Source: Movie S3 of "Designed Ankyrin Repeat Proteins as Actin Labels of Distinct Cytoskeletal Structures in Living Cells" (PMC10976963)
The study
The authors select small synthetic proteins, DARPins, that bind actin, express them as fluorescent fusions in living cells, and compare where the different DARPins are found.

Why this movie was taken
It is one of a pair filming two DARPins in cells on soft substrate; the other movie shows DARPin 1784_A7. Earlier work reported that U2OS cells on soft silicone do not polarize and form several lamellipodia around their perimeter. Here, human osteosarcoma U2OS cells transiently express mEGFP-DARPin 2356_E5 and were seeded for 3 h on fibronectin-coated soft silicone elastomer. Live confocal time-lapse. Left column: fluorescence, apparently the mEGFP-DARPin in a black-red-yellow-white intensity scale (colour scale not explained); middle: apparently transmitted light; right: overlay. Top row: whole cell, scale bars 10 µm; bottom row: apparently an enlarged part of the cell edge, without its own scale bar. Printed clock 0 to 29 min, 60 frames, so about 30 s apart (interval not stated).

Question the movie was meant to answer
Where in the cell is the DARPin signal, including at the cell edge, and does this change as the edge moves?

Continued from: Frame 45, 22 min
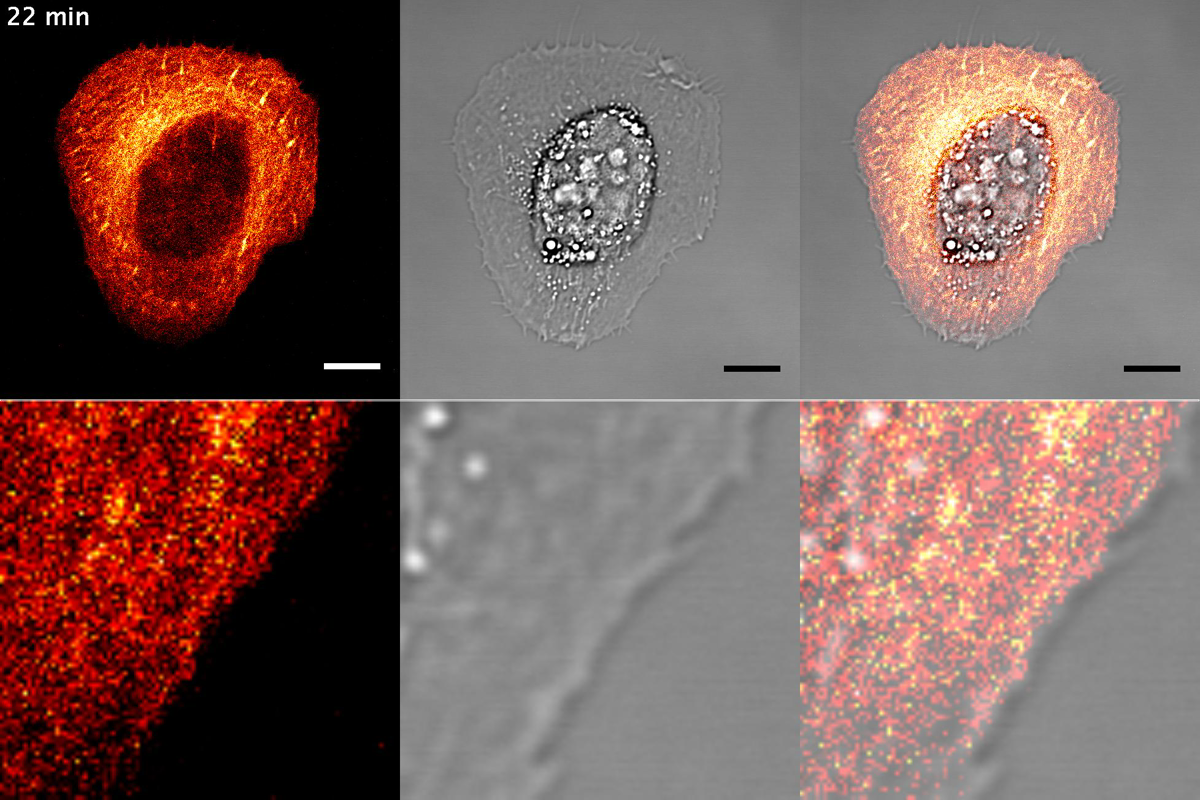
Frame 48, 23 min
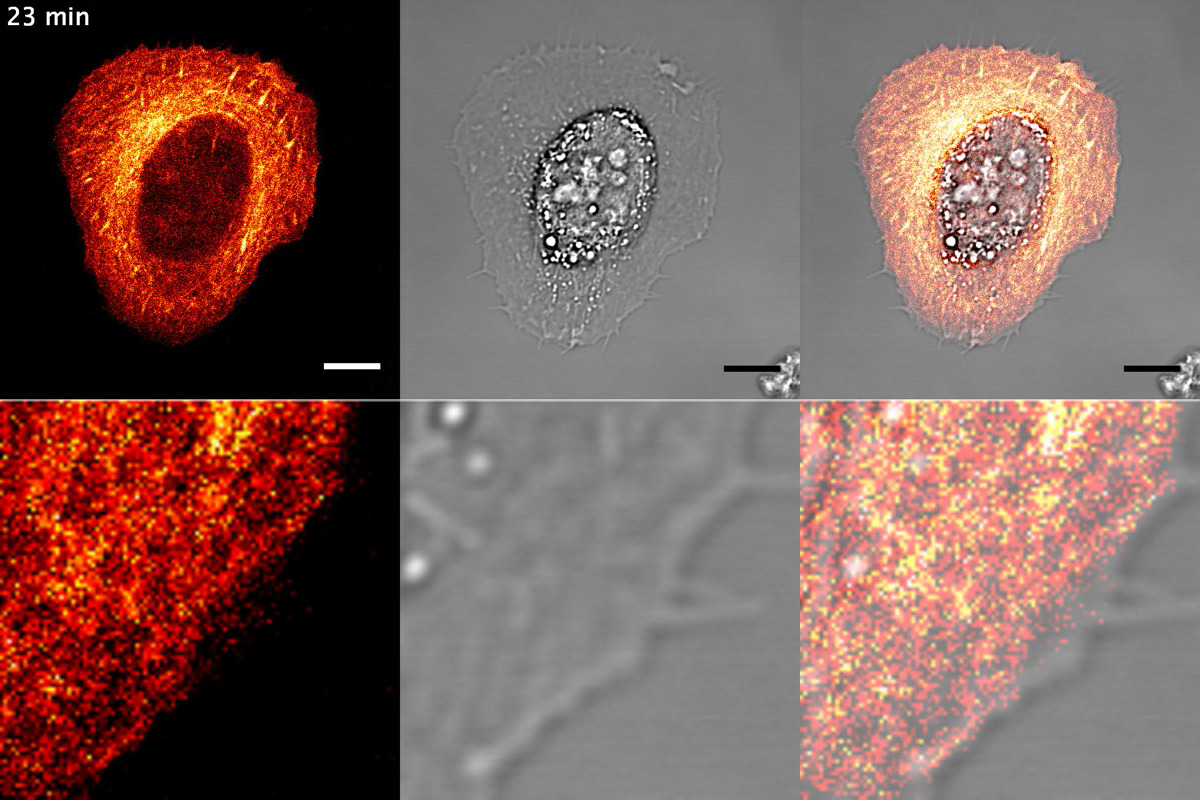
The cell now breaks its smooth margin into spikes with membrane between them. In the enlarged region, the upper stretch first bulges into a rounded lobe. Within the next 30 s it re-forms the corner with a short spike, and a second spike appears midway down. By 23 min both spikes are longer, and the margin around the midway one lies beyond its 22 min position while the lowest end has drawn back. Their outward growth fits filopodium-like actin bundles, and the corner's return makes a local anchor more plausible.

Only sparse DARPin signal reaches the newly advanced membrane near the midway spike, and both shafts remain nearly unlabelled. At the lowest end, which is retracting, the signal instead reaches the margin and forms a weak, narrow rim. The two segments therefore behave oppositely at the same moment, as expected if 2356_E5 is missing from freshly built actin but stays on filaments at a withdrawing edge, although a fold there adds thickness.

Behind the edge, the DARPin-positive patch near the upper margin persists. Perinuclear fibres look crisper, as do spikes around the narrow end, but a focus shift probably contributes, so I would not infer new bundle assembly. A loose refractile body, unlabelled, enters the field well away from the cell.

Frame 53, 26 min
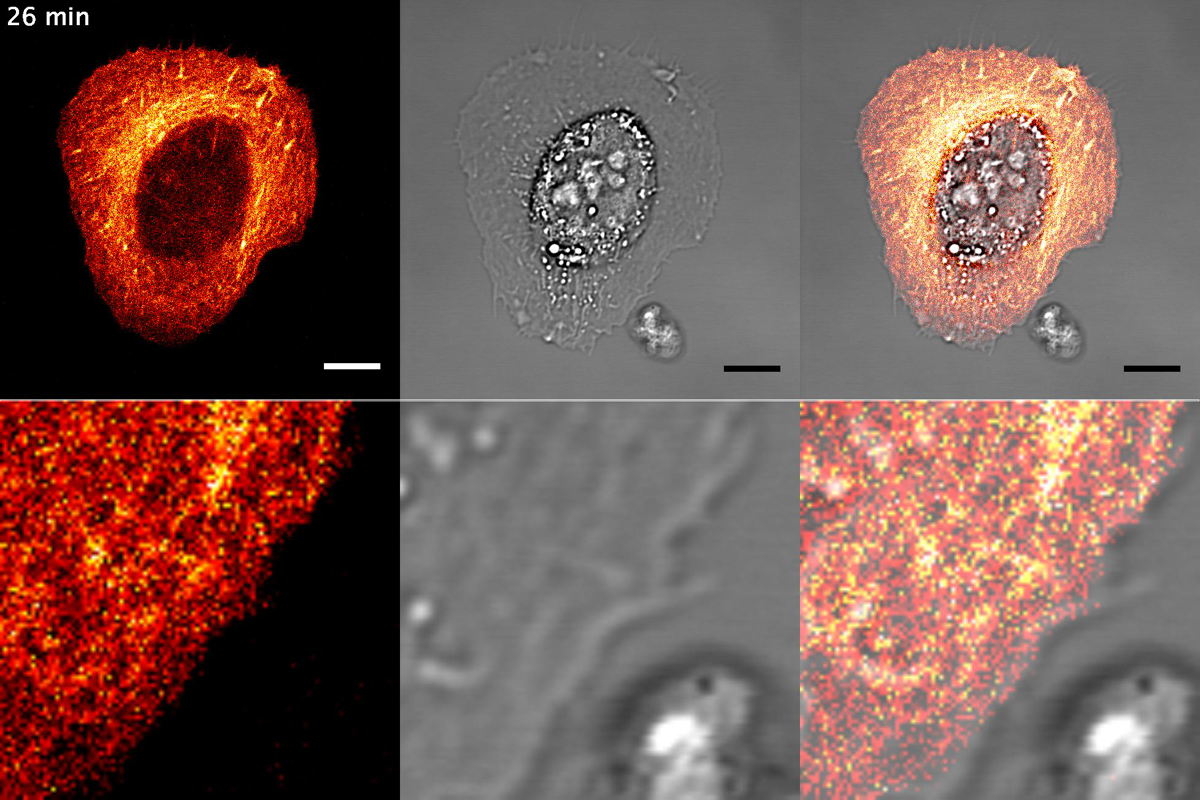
The cell keeps repositioning its spikes as membrane fills in and draws back beside them. In the enlarged region, the midway spike swings toward the recurring corner by about 24 min while the lowest end refills with another DARPin-poor strip. By about 25 min that spike has shortened and a new one emerges lower down, persisting to 26 min beside a notch as the corner spike fades. Such turnover fits filopodium-like bundles moving sideways along the edge, as described in other cells (PMC2910478), so a fixed anchor at the corner explains only part of the pattern.

A DARPin rim marks the upper stretch and corner around 24 min, then fades; the spikes stay nearly unlabelled. The short radial streak behind it remains in place and reads longer by 26 min. At the shoulder of the broad end, where the margin is withdrawing fastest, folds in transmitted light coincide with a bright DARPin patch at 25 to 26 min. Compacted actin or doubled cytoplasm in a folded, retracting lamella could explain it, so 2356_E5 is not absent from every edge structure.

A refractile, unlabelled body, probably a loose cell or debris, arrives beside the lower edge at roughly 9 µm/min, faster than U2OS cells usually crawl, so it is probably drifting. The edge shows no clear response yet.

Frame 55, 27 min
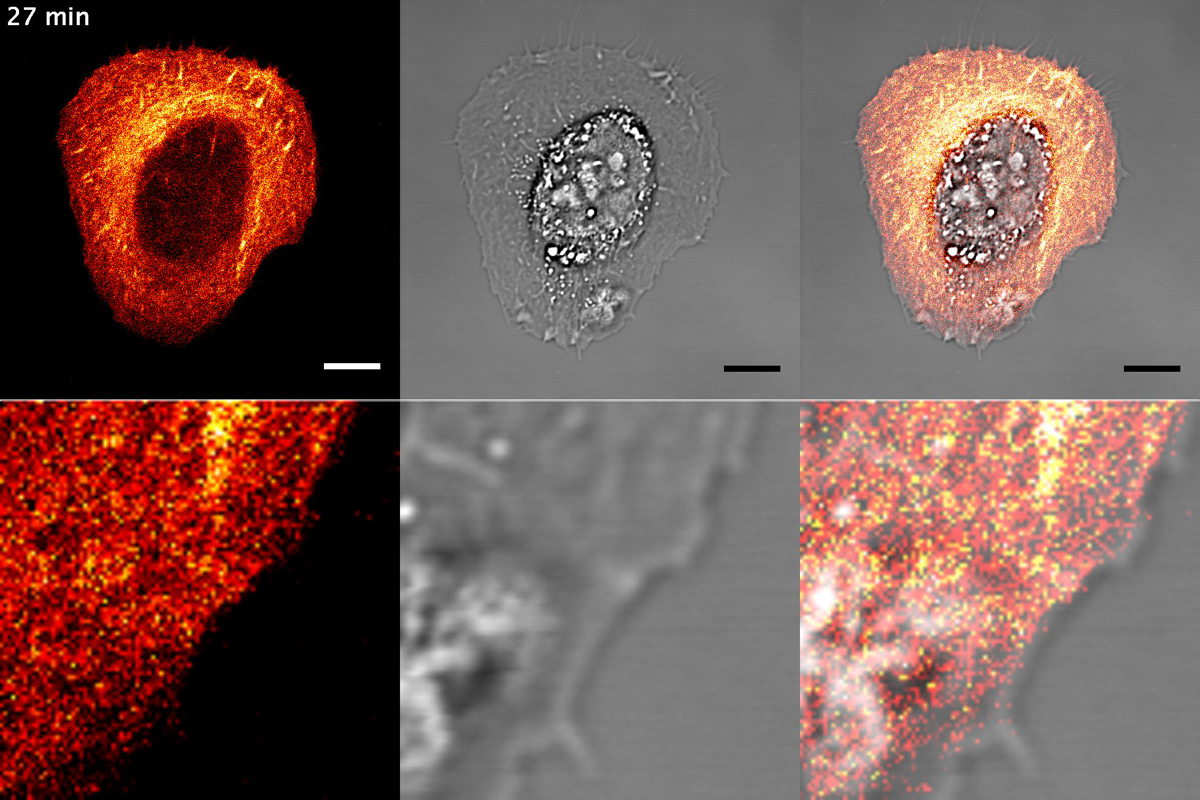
The cell continues its edge cycle while the unlabelled body passes across it. In the enlarged region, membrane fills the notch beside the lower spike within about 30 s, giving a smooth convex lobe. By 27 min the corner is stepped again, the earlier spike is gone, and a short, forked spike projects from the lowest end. The filled notch remains ahead of its 26 min contour, but its outer strip and the new spike are again DARPin-poor, and no clear rim forms at the corner.

The body crosses the margin and comes to overlap the cell's interior at about the same speed as before, without visibly pushing the edge. No local DARPin accumulation, such as a cup or ring, appears beneath it. It therefore probably drifts over the cell, although this focal plane could miss a dorsal response.

The short DARPin-positive streak stays in place through both events, as expected of a substrate-anchored bundle. The narrow end dims while its spikes sharpen in transmitted light, perhaps through a focus change.

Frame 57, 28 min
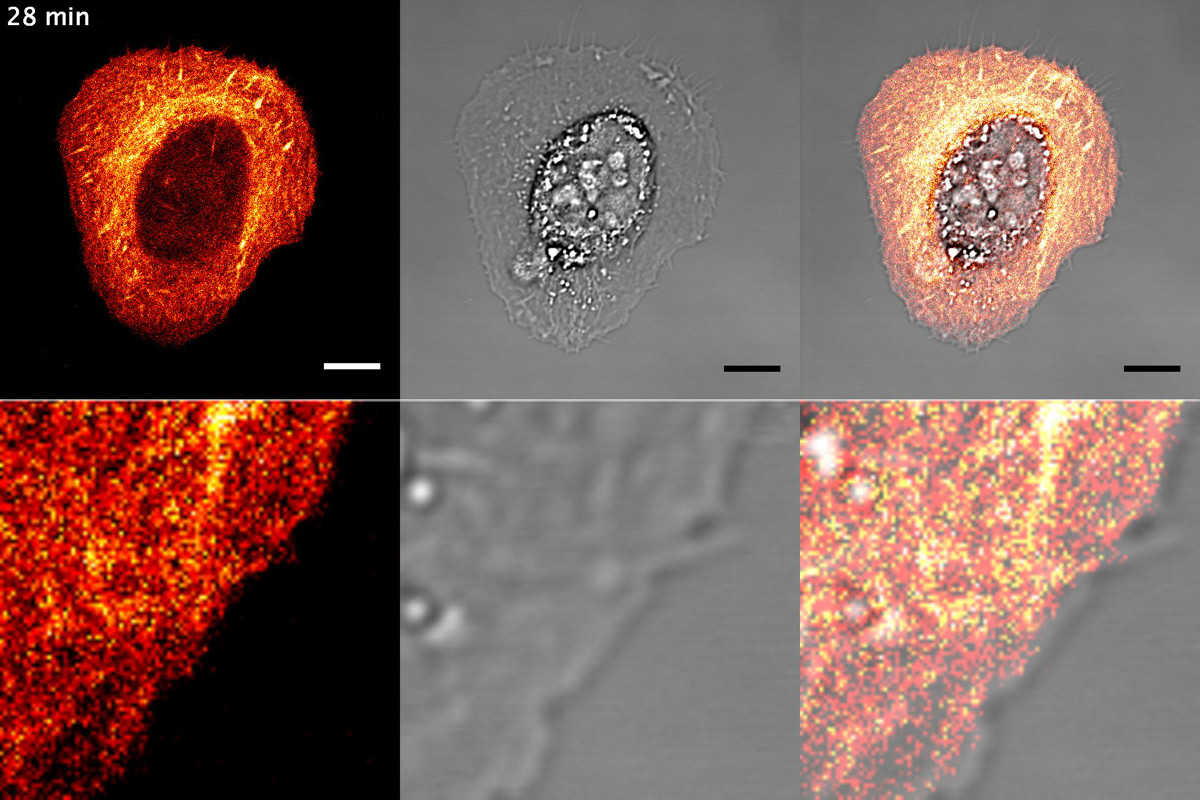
The cell refills its drawn-back margin once more and then extends a spike from the recurring corner. In the enlarged region, the concave lower stretch fills out within about 30 s, absorbing much of the forked spike. A small projection at the corner then lengthens into a clear spike by 28 min, while the margin just below draws back slightly. The corner's return again favours a persistent local anchor, though sideways-moving bundles could contribute.

The refilled strip is DARPin-poor at first. By 28 min the signal reaches closer to the slightly withdrawn margin and into the spike's base, but not along its shaft. The short streak behind stays in place and reads longer, and other radial streaks look crisper, perhaps through better focus.

The loose body, if it is the same one, passes on to the perinuclear region at roughly 15 µm/min, faster than before, with no local DARPin change. That further supports drifting over the cell, although dorsal transport is not excluded.

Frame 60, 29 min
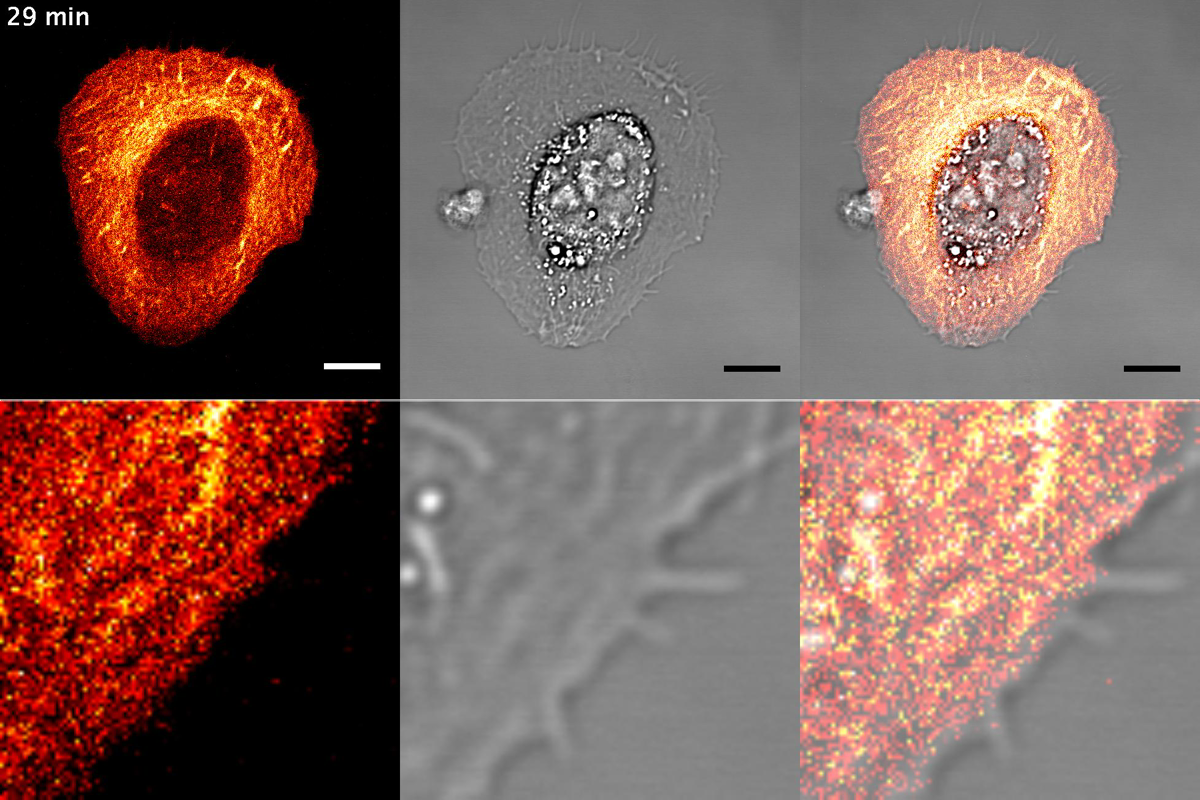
The cell advances this margin again and breaks it into several spikes. In the enlarged region, the lower stretch fills out within about 30 s as a midway spike appears. A notch then opens above the recurring corner and a spike forms at the lowest end. By 29 min the notch has refilled, the corner spike is largely absorbed, and the upper and middle stretches lie ahead of their 28 min contour.

DARPin signal follows the advancing cytoplasm and briefly traces the corner spike's base, but no continuous rim forms and the spike shafts stay nearly unlabelled. The short inner streak persists. Across the movie, then, 2356_E5 favours inner fibres and bundles over fresh protrusions. Because another DARPin in the same study marks equally thin edges strongly, slow loading onto young, flowing filaments is a better explanation than thinness alone, although this cell has no total-actin marker. At the broad end, the folded and retracting shoulder stays comparatively bright.

The loose body moves outward across the far margin at roughly 10 µm/min and is nearly clear of the cell. Retrograde actin flow would carry cargo inward, so dorsal transport is now unlikely and drifting more probable.

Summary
This U2OS cell renews its border locally while its broad end slowly retracts. Actin assembly probably pushes thin lobes and spikes outward until retrograde flow and tension draw them back, although neither was measured. The enlarged margin filled by about 1 min and again by 4 min, formed thin lobes at 6 and 13 min, and carried a ruffle inward from 9 to 11 min. From about 15 min spikes came and went, often near one corner, and between 18 and 20 min a protrusion travelled about 5 µm along the edge. In fibroblasts on glass, lamellipodia protrude for about 38 s and retract for about 28 s (PMC4167701), so frames 30 s apart may miss whole cycles.

The cell also shifts as a whole. The broad end withdrew by 2–3 µm by 20 min and 3–5 µm by 29 min, most at its shoulder. The nucleus moved about 2.6 µm toward the narrow end, whose margin stayed in place.

2356_E5 labelled fibres around the nucleus throughout, and short radial streaks became more distinct by 9 min, partly perhaps through focus. Streaks in the enlarged region kept their places; two tracked at the broad end slid inward 4–6 µm. A loose body entered the field at 23 min and drifted across the cell from 26 to 29 min without visible effect.

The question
The movie answers largely. 2356_E5 is strongest in inner cytoplasm, on perinuclear fibres and radial streaks, over a haze that is probably partly unbound probe; the nucleus is dim. Signal falls toward the edge. It does change as the edge moves: relative to cytoplasm 1 µm further in, the outer strip carries about a quarter of the signal where the edge has just advanced, about two thirds where it is still, and about four fifths where it has just retracted. Faint rims therefore belong to slow or withdrawing edges (18, 20, 21, 23 min), and lobes and spike shafts stay poorly labelled (6, 13, 26, 29 min). Folds at the broad end's shoulder are brighter than their surroundings.

The companion movie helps: 1784_A7 forms an edge band three to four times brighter than the cytoplasm behind it, so thinness alone does not explain its absence here. The supplement also reports 2356_E5 in lamellipodia when actin is arrested, and the authors link slow probe turnover to stress-fibre labelling. Slow loading onto young, flowing filaments is thus the likely reason. Affimer 6, another actin binder, likewise misses dynamic ruffles but marks stable fibres (PMC5920084). Without a total-actin or volume marker, some contribution of thickness remains.

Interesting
First, fine spikes at the broad end are already visible in the first minutes and lengthen as the margin withdraws. The longest grew from about 4 to 8 µm, roughly 3 µm by recession of its base and 1 µm by advance of its tip, so it resembles a retraction fibre that still elongates. Confidence is moderate. Faster imaging with membrane, integrin and myosin X markers could separate the two.

Second, spikes return near one corner, which smooths out at 22 min and re-forms by 23 min, while other spikes travel along the edge. A local adhesion may anchor it, or sideways-moving bundles may converge there. On soft gels, filopodial adhesions can locally restore protrusion cycles (PMC4167701), which would fit the first idea. Confidence is low to moderate. Paxillin imaging with traction force microscopy could test this.

Third, the broad end's streaks slide inward with the margin while those on the opposite side hold. This suggests unequal adhesion or contraction, possibly an early step toward polarity (low to moderate confidence). Substrate stretching could add to the movement, and fiducial beads in the elastomer would show it.

